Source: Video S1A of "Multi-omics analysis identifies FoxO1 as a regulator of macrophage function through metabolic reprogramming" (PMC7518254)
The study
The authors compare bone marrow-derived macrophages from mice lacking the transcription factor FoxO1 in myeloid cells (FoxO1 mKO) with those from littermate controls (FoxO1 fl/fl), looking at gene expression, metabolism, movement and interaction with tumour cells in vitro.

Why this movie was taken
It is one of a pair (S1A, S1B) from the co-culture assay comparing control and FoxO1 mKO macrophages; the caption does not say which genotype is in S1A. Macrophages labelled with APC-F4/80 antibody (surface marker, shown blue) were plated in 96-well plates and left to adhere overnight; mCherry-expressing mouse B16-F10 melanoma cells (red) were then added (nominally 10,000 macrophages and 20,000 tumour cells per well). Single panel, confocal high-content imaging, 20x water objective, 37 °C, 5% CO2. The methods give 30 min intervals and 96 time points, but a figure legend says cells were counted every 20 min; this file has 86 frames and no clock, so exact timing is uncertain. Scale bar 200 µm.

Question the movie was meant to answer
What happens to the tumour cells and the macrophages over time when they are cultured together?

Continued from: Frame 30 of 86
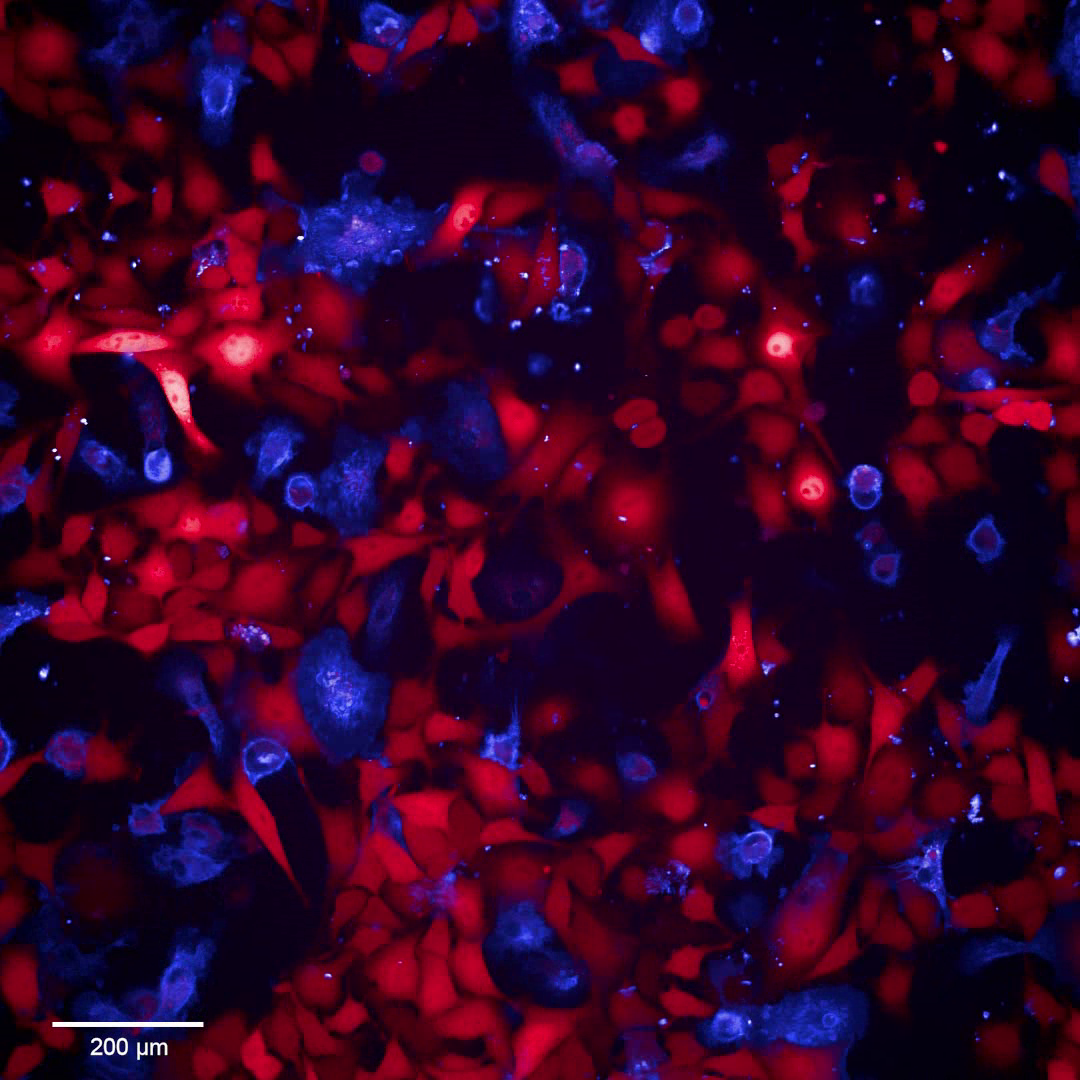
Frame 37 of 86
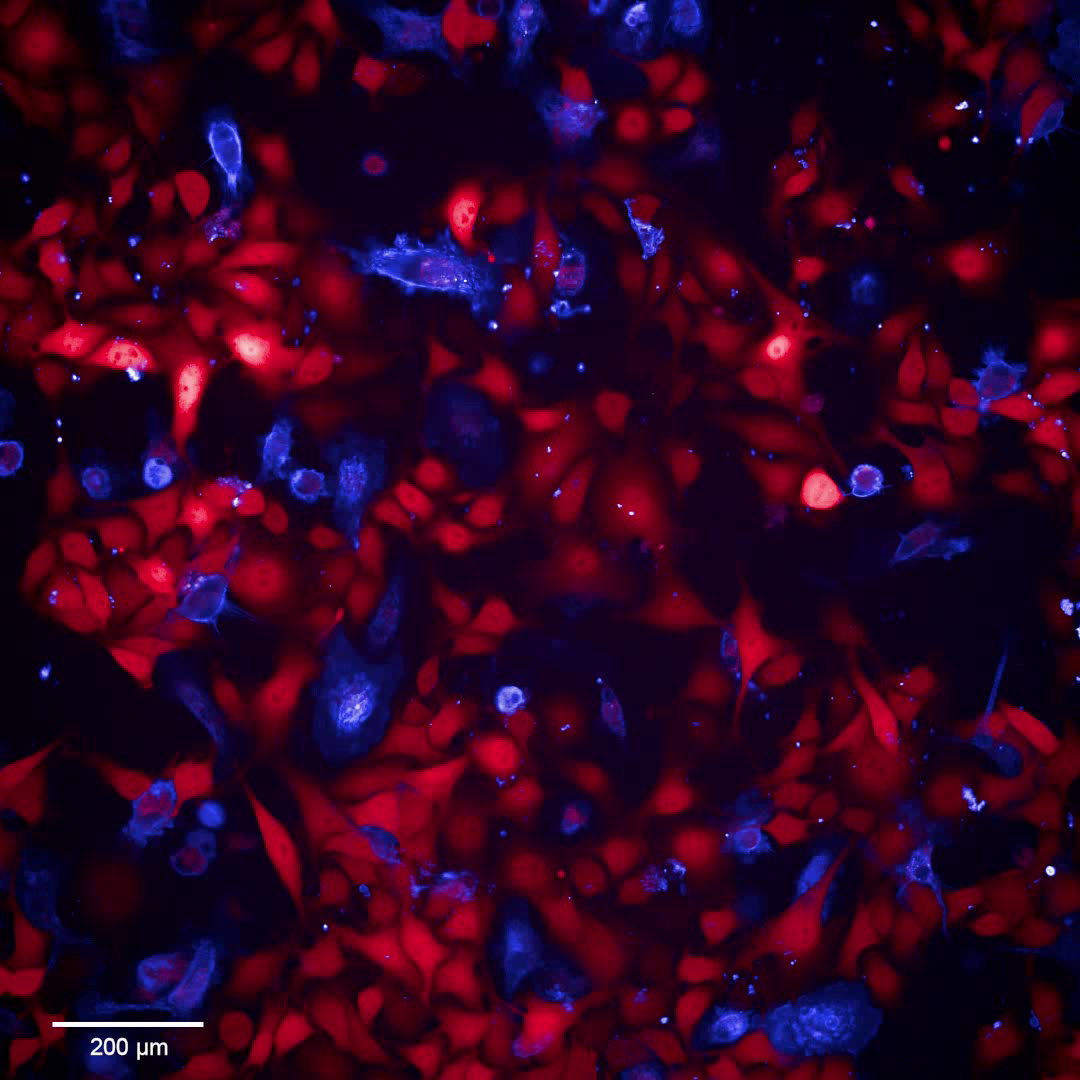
The macrophages are patrolling without a clear tumour kill, and melanoma cells refill the space they leave. The round macrophage beside the tumour spindle at lower left migrates about 200 µm toward the head of the gap and into the neighbouring tumour sheet, spreads, and stops against a speckled F4/80-rich body. That body becomes harder to distinguish, so uptake is possible but unresolved. Tumour cells close the narrow gap behind it. The central rounded gap also shifts and partly fills, supporting a thin, moving macrophage rather than lasting tumour loss.

The upper-left macrophage polarises from a ruffled sheet into a spindle. It leaves the small mCherry body behind, and its larger tumour neighbour remains intact. Under the bright cluster, an F4/80-bright fragment now sticks to a melanoma cell, possibly membrane left by the macrophage below.

New tumour pairs appear near the centre and top. A bright cell touching a round macrophage becomes larger and loses its visible nucleus, probably entering mitosis.

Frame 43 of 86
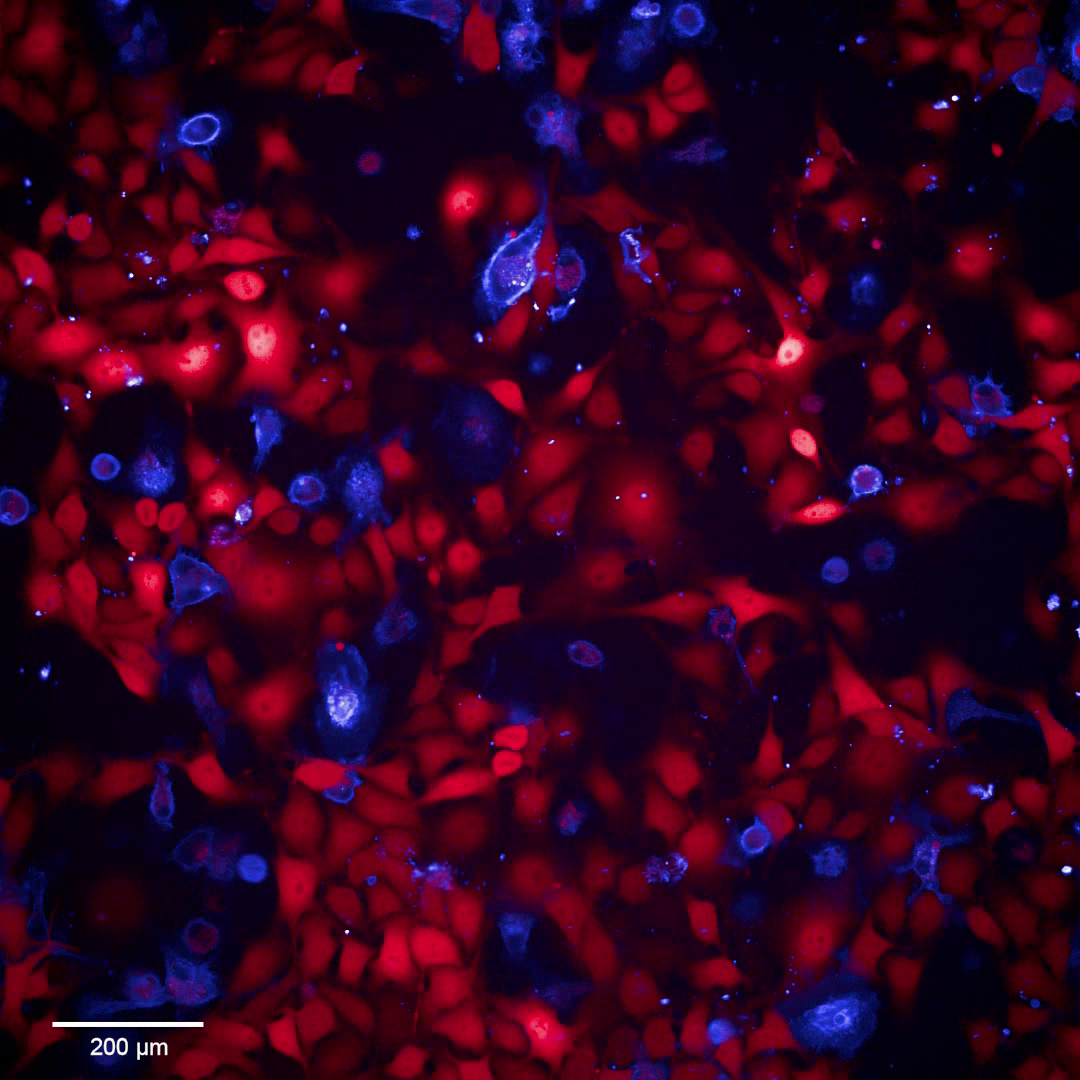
The melanoma cells keep dividing even beside macrophages. The bright cell touching a round macrophage becomes two daughters by frame 41, confirming the suspected mitosis, while the macrophage stays round. Other pairs appear at upper left, and a clear facing pair forms in the lower centre.

Some macrophages seem to claim territory without visibly killing. Under the bright cluster, two round ones spread around frames 40–41, though one soon rounds up again. Over the same period, the tumour cell reaching past them thins its process to a thread and pulls it back, surviving intact as a rounded gap opens. In the central gap the occupant can now be seen: a round macrophage elongates at frames 37–38, crawls in and settles inside, with faint F4/80 haze and curved tumour borders around it. The lower-left gap widens too, though tumour retraction could contribute.

The upper-left macrophage draws out a thin tail, retracts it and advances about 100 µm until it lies close to another macrophage, with a tumour cell between them. On the right, two macrophages that already touched at frame 37 pull apart: one withdraws a long process and both round up. This is separation of neighbours, not division.

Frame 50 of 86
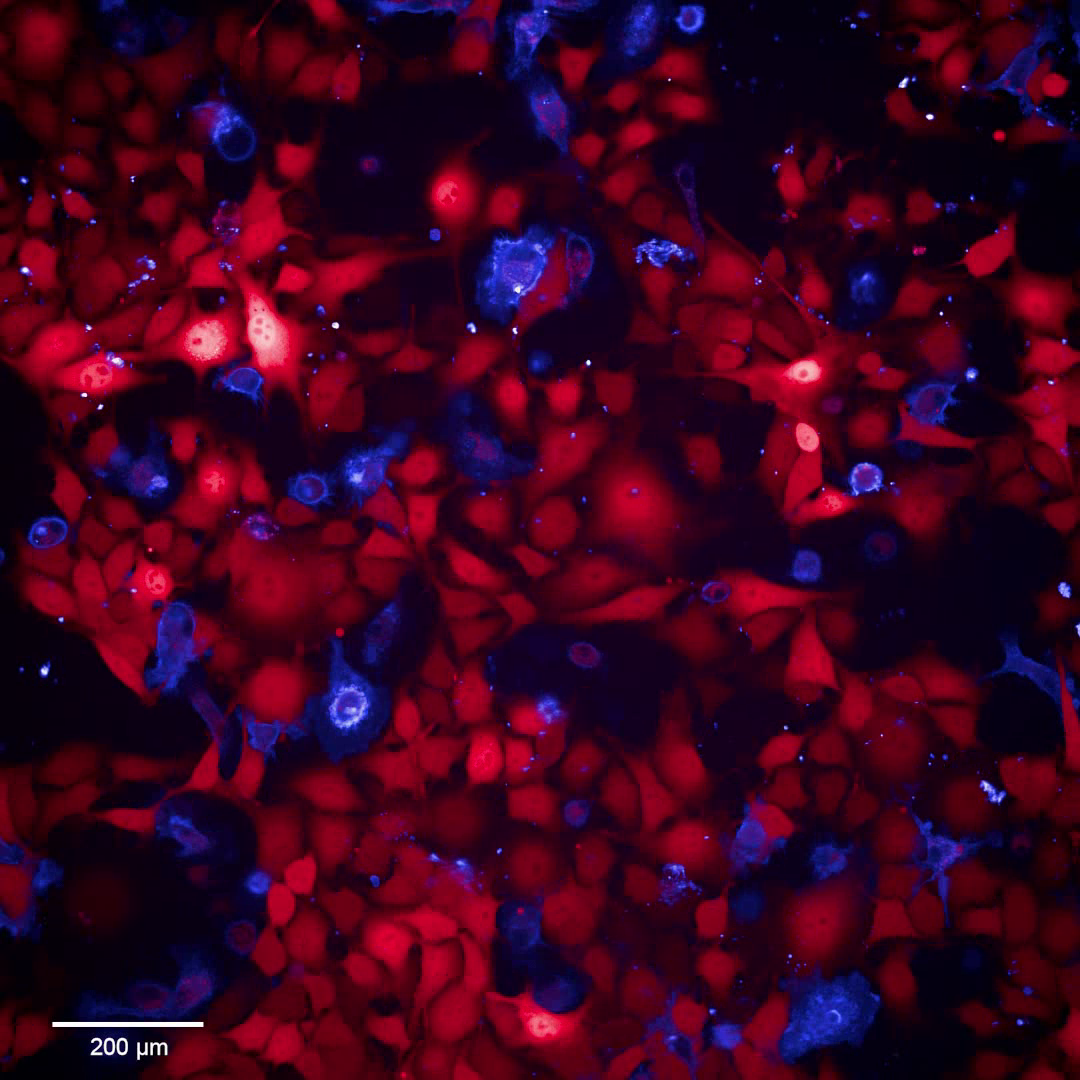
The melanoma cells still expand while the macrophages migrate and remodel, with no clear uptake. Near the bright cluster, the round tumour cell with a pale midline at frame 43 becomes a close pair at once and respreads, so it was in late mitosis. Above the lower-left gap, two probable sister pairs appear around frame 47. Tumour cells also encroach on the central gap and on the one around the macrophage below the bright cluster, so macrophage-held space remains reversible.

That macrophage is touched by its small round F4/80-positive neighbour from frame 47. The neighbour stays distinguishable but blurs and fades through frame 50, so it is probably leaving the focal plane and not being swallowed. The bright patch inside the larger macrophage condenses from its own F4/80-rich centre. Nearby, a triangular macrophage extends processes in both directions, retracts its rear and slips past or beneath a tumour cell, emerging about 85 µm away beside an elongated macrophage; the tumour cell is unharmed. The speckled F4/80 and mCherry debris its process approached persists, so contact did not clear it.

The upper-left macrophage converts from a spindle into a ruffled sheet, and the tumour cell between it and its neighbour survives.

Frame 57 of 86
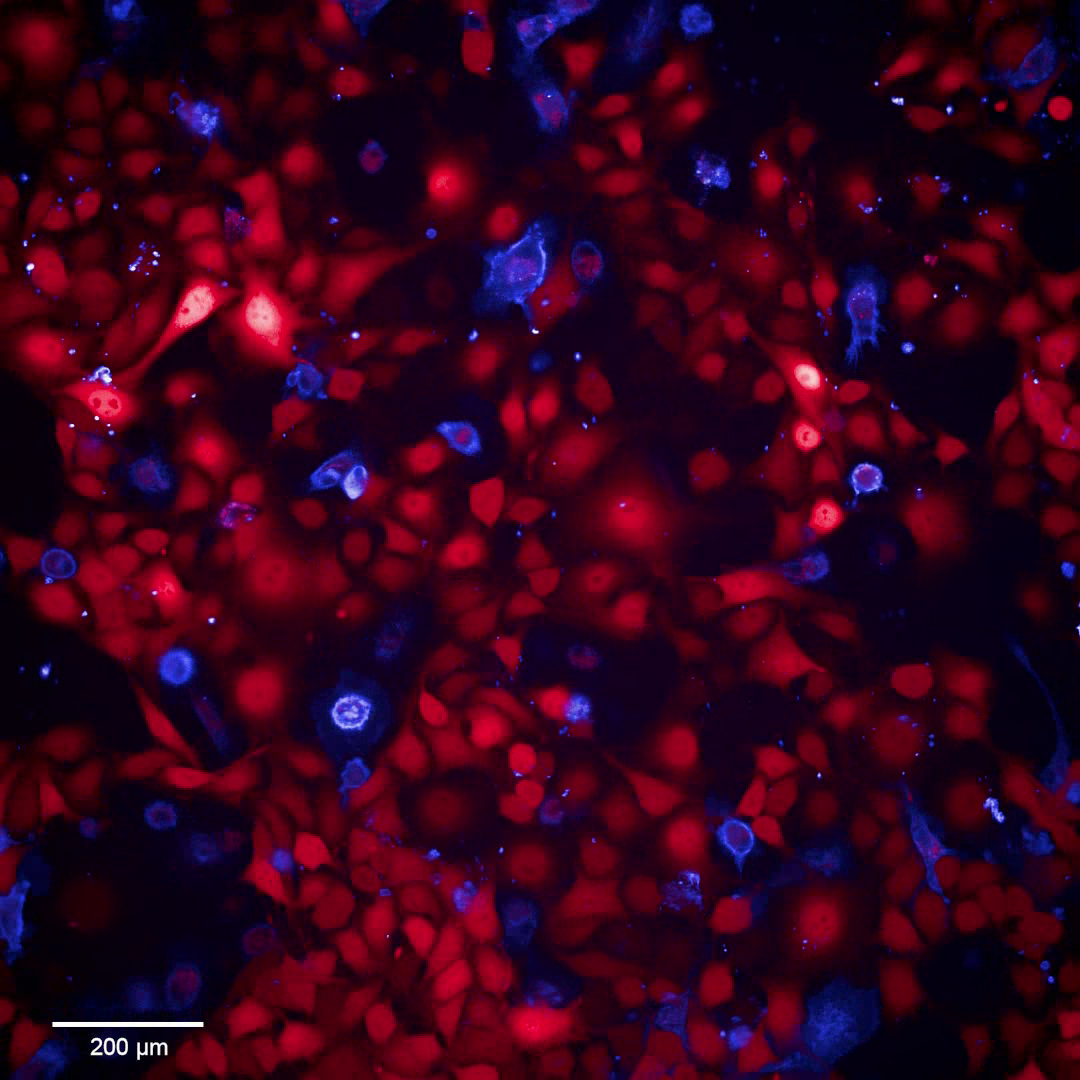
The macrophages are mostly contracting and contacting each other, while the melanoma cells keep dividing. Fresh close tumour pairs appear in the lower centre by frames 56–57, and the tumour cells there pack more tightly as compact, cobblestone-like cells.

Below the bright cluster, a broad F4/80-rich macrophage beside a round one sends a long process between tumour cells by frame 53. At frame 54 it condenses within one interval into an F4/80-bright ball with a short tail. Its round neighbour then spreads and presses against it from frame 55. Both remain distinguishable, so this could be adhesion or the start of clearing a dying cell, but not completed engulfment. Nearby, another broad macrophage condenses into a small spindle. At left, the former triangular macrophage collapses into a smooth ball between frames 56 and 57; detachment, death or mitosis could each explain that.

The macrophage under the bright cluster crawls past a strongly mCherry-filled melanoma cell, which survives. So does the tumour cell beside the upper-left macrophage. The lower-left gap stays open, but tumour cells encroach on the central gap, again showing that cleared space is not necessarily lasting.

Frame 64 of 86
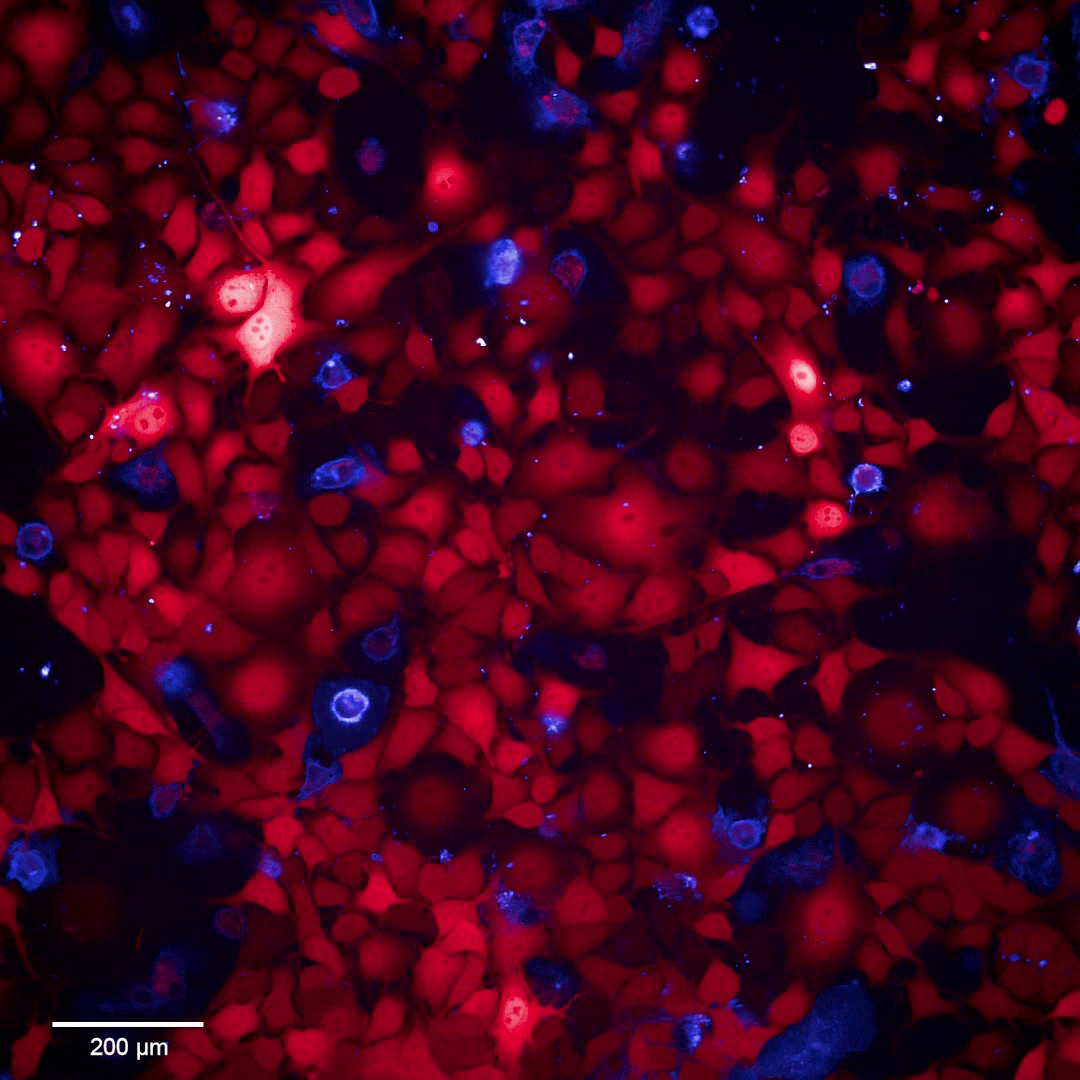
The melanoma cells are in another burst of division, and macrophage contact does not stop it. At frame 61 a close tumour pair appears directly beside the small spindle-shaped macrophage, which itself rounds into a ball while both daughters persist. Another tumour cell rounds up at left by frame 62 and becomes two daughters by frame 63, which then respread. At the bright cluster, the long-tailed cell shortens its rear and fits against its neighbour, both intact.

The macrophages remain plastic. The one that balled up at left regains a ruffled edge by frame 58 and stays single, arguing against mitosis or completed death. The F4/80-bright oval loses its compact outline by frame 58, but haze persists beside its partner, so respreading or a focus change is as likely as uptake. The ruffled macrophage near the upper centre contracts quickly by frame 59.

The ring-bearing macrophage still spreads a thin F4/80-positive skirt, now dimmer than its bright ring, that fills its gap up to the tumour neighbours. This strengthens the idea that flat macrophages occupy some of these spaces.

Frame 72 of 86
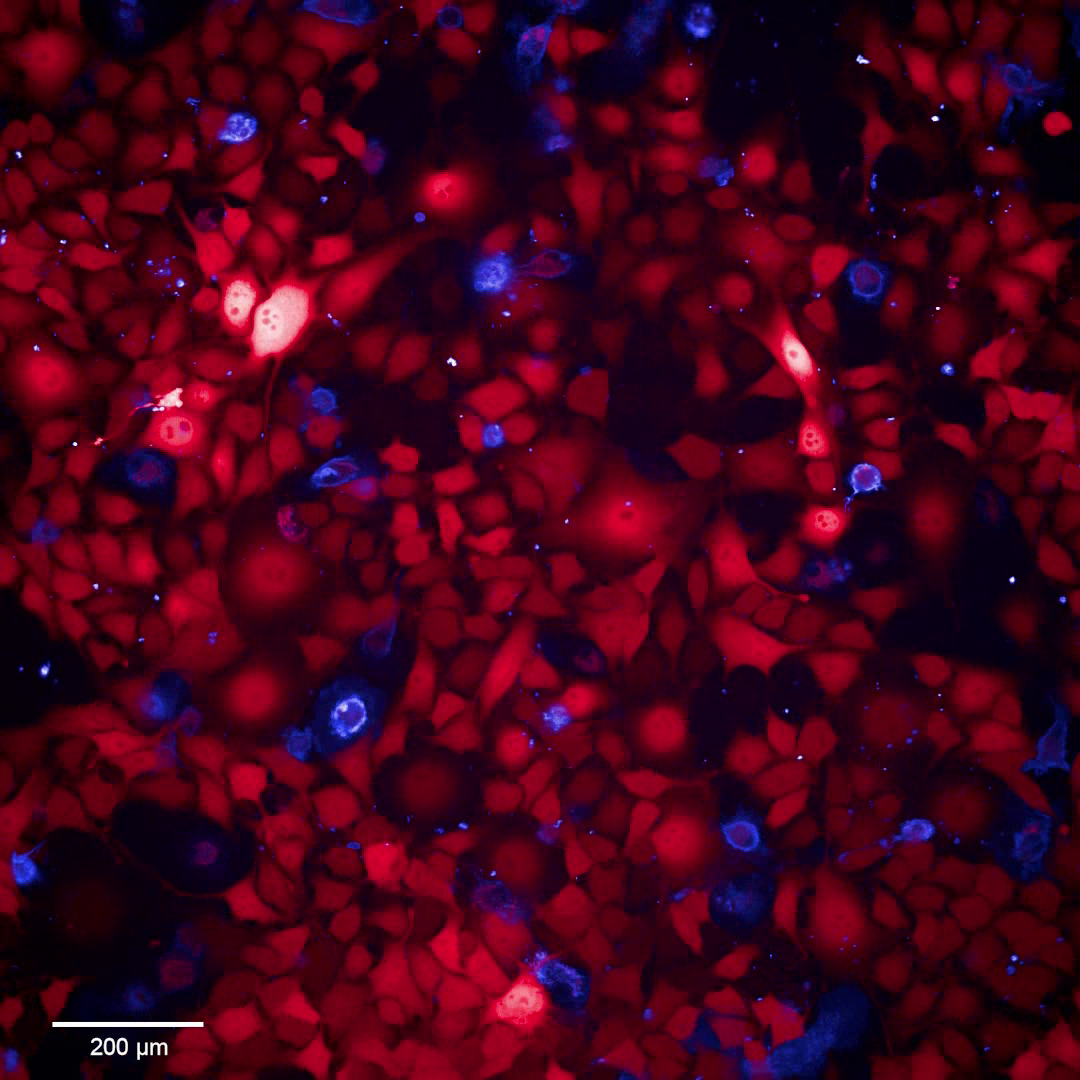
One strongly mCherry-filled melanoma cell has probably died, the clearest tumour loss so far, while division continues around it. Left of the bright cluster, a bright spindle pressed against a sister-like cell draws out a long thin process by frame 67. It then collapses into a dense, very bright body by frames 68–69, its process breaks up at frame 70, and it is jagged by frame 72. The flat macrophage below stays put, but a small, blurred, F4/80-positive body lies against the collapsing cell from about frame 67 to frame 72. It could be a rounded macrophage just out of focus or a macrophage remnant. Killing, early clearance and coincidence with spontaneous death therefore all remain possible. The adjoining tumour cell survives, and new tumour pairs appear close by at frames 67 and 69.

The ruffled upper-centre macrophage inflates several rounded blebs at frames 67–69, nearly all gone by frame 72. Their withdrawal suggests transient cortical weakening rather than completed apoptosis.

In the lower-left gap, two F4/80-positive macrophages lie side by side at frames 69–70, but one centre is seen from frame 71, by overlap, exit or uptake. At the bottom, a macrophage presses against another bright tumour cell, which remains intact.

